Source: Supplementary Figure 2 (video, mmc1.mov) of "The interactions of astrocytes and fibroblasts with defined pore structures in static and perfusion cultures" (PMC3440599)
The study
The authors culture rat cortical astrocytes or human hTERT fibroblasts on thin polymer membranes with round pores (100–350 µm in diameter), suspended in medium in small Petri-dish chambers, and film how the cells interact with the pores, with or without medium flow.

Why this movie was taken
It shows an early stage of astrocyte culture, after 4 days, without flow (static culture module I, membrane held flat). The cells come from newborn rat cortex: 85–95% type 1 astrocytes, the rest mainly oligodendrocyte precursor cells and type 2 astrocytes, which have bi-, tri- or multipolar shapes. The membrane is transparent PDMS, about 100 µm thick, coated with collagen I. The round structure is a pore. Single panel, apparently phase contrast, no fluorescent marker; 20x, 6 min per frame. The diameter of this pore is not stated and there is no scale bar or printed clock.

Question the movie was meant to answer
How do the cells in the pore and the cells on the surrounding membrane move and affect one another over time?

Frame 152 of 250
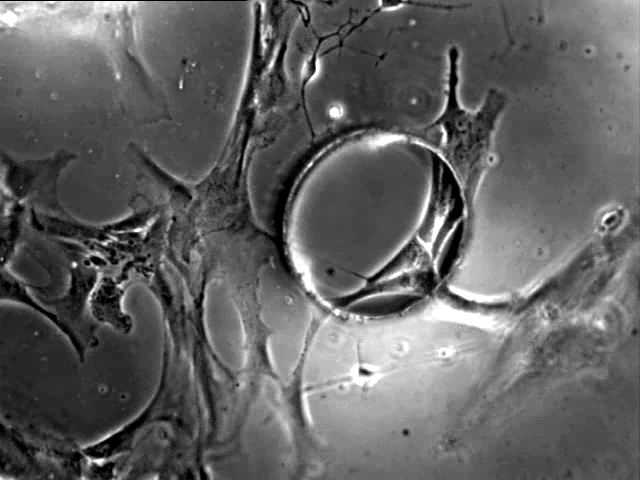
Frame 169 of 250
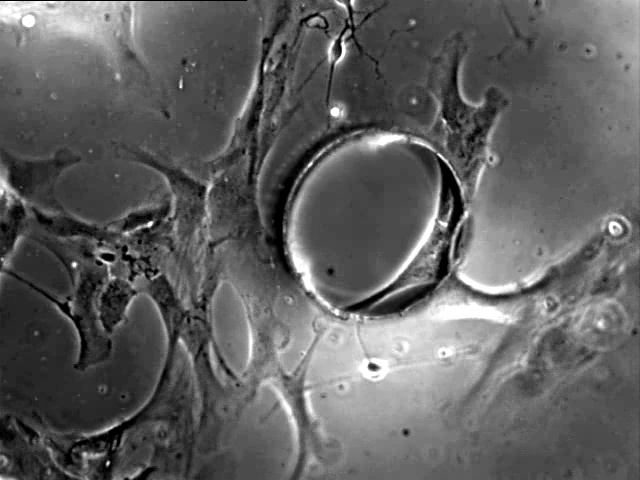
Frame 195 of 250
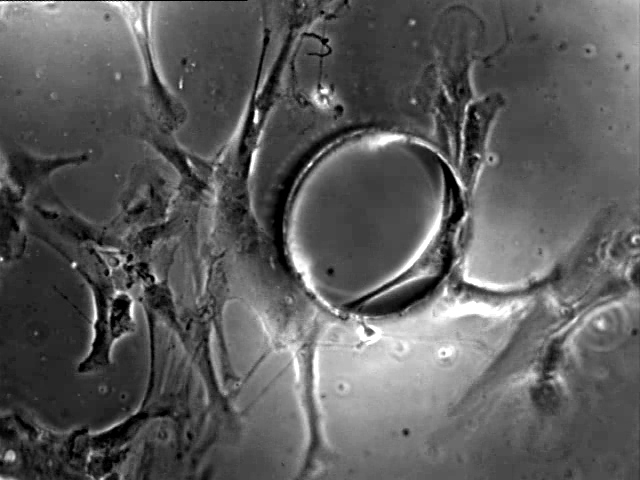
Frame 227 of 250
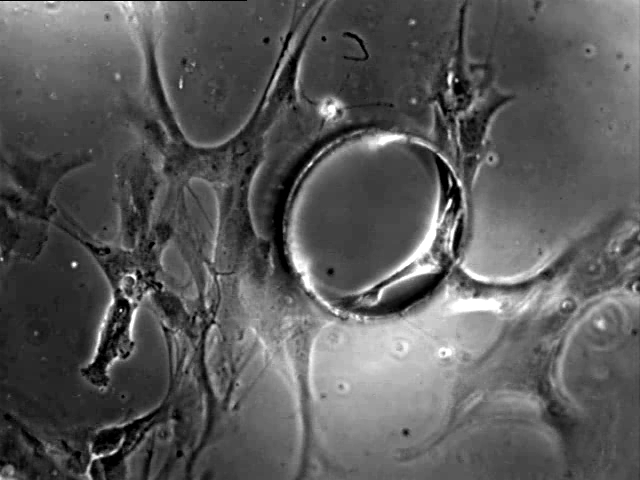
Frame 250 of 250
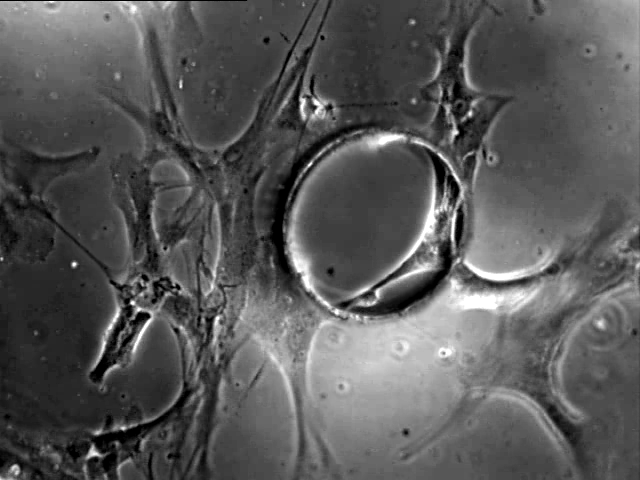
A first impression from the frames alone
Small glial cell pulls itself onto a refractile particle, which loses its brightness before the body arrives. The notes read this as movement toward the rim that stopped short, but the frames suggest a different target. A phase-bright round particle sits in one place from frame 1 to about frame 178. The cell's fine process ends beside it, near the rim, until about frame 157. By frames 164-178 the process has swung straight and appears to end on the particle. The body then moves along that line. Between frames 178 and 185 the particle turns from bright to dark without moving, and by about frame 227 the cell body occupies almost exactly that spot. Inference: the cell may have used the particle as an anchor, or captured or engulfed a dead cell or debris. Oligodendrocyte precursors elsewhere are reported to take up material, but nothing here proves uptake.

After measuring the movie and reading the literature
Retracting glial cell tugs a particle, which darkens
In one filmed event, a thin arm of a small branched glial cell swept against a bright round speck beside the pore, the speck jumped about 10 micrometres toward the cell just as that arm tore loose, and half an hour later the speck turned from bright to dark in one frame, before the cell body came down to that spot.

This is one particle and one cell in one movie. What the particle is, whether it was taken up and whether the cell caused its darkening are all untested: there is no label, dye or z-stack, and the one other movie available offers no comparable pair.

A small branched glial cell sits above the pore next to a phase-bright particle that is there from frame 1. The first reader proposed that the cell pulled its body along a process fixed to this particle, which darkened without moving. Frame-by-frame inspection keeps the darkening and rejects that mechanism.

Until about frame 163 the process bends to the rim beside the particle. It then straightens, sweeps sideways and meets the particle near frames 168-170; the particle shifts right by about 5 px while a segment still runs on to the rim. Between frames 176 and 177 the process lets go and the cell rounds up. In that interval the particle jumps 9.5 px toward the cell, the largest of 180 steps (median 1.2 px), with rim shift of 0.05 px or less. It then slides back. A thin strand to the cell is visible by eye, though its measured contrast barely beats control paths from frame 178. The process is lost and the body moves up and left; it comes down only after about frame 185, led from elsewhere.

Between frames 181 and 182 the particle goes from 188 grey levels above its surroundings to 38 below, and stays dark. Fixed spots and the rim do not change, so focus is not the cause. No part of the cell covers it then, so engulfment did not cause the switch, and a dark remnant lies outside the body at frame 199. Collapse or rupture of a dead cell is the simplest account; loss of its bright upper part is not excluded. Against a trigger by the tug: the switch came 30 minutes later, and the bright area was already shrinking before contact, 178 to 129 px, partly through segmentation.

The same cell also trails one dark curled strand that seems to reach the body near frame 237; tracking failed there, so this rests on images.

The paper does not discuss the particle, though a bright spot is visible in Fig. 5A; Figs 2-4 add nothing on it. Astrocytes that stick to corpses and haul them in have been filmed (PMC3312890). What is left as new is a single unlabelled case, perhaps in another glial type. Cell-type staining, a membrane-permeability dye and z-stacks would settle it.

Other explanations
1) The cell pulled its body along a process anchored on the particle: against, process lost at 176-177, body moved away, descent started about 9 frames later from another process. About 0.05. 2) Engulfment caused the darkening: against, nothing dark or bright of the cell covers the particle at 181-182 and the remnant is outside the body at 194-199. About 0.03; uptake after 200 about 0.2, untested. 3) The bright upper part floated off, leaving a dark residue: fits the one-frame change and the small dark dot below the particle at 177-181; not excluded. About 0.3. 4) Gas bubble or oil droplet: sharp switch fits, persistent dark remnant does not. About 0.1. 5) Spontaneous corpse decay independent of the tug: supported by the shrinking bright area before contact and the 30 min delay; a version of the rupture reading, and more likely than tug-triggered rupture. 6) Focus change or splice: excluded. Below 0.02. 7) Jump and detachment coincide by chance: 1 of 180 steps, in the right interval and direction. Below 0.05. 8) Stage shift or segmentation error: shift 0.05 px or less; jump visible by eye.

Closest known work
Nearest, PMC3312890 (passages opened): cultured mouse astrocytes filmed sticking to dead cells with their processes, dragging them to the body and engulfing them; oligodendrocytes overlapped fewer dead cells (0.73 vs 2.32 per cell). Same: process sticks to and moves a corpse-like object. Left as new: one small branched cell (unlabelled), tug with slide back, one-frame contrast reversal; no uptake shown. PMC9534756 (passages opened): OPCs engulf and digest synapses in mice; different target and evidence. PMC10486984 (passages opened): NG2+ cells moderately internalise myelin particles in explants; fixed tissue. PMC9047449 (passages opened): quantitative phase falls more in necrotic than apoptotic cells; general support only. PMC3676349 (passages opened): oligodendrocyte processes retract and regrow; no particle. PMC6414652 (search opening only): recoil after adhesion failure in fibrous matrix.

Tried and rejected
Focus, splice and stage shift. The step at frame 43 rejected as motion after viewing it. Flip scan: 1 static object among 9 displayed of 18 hits. Tracking of the dark remnant drifted after about 205. Strand tracking failed twice, from about 218 and in most frames of 212-239 with a restricted mask (it found the strand at 233-235 but not at 236-239), so its arrival at the body rests on images only. Not done: audit of other processes touching particles, so frequency is unknown. Searches found nothing closer than the astrocyte paper, which is not proof of absence.

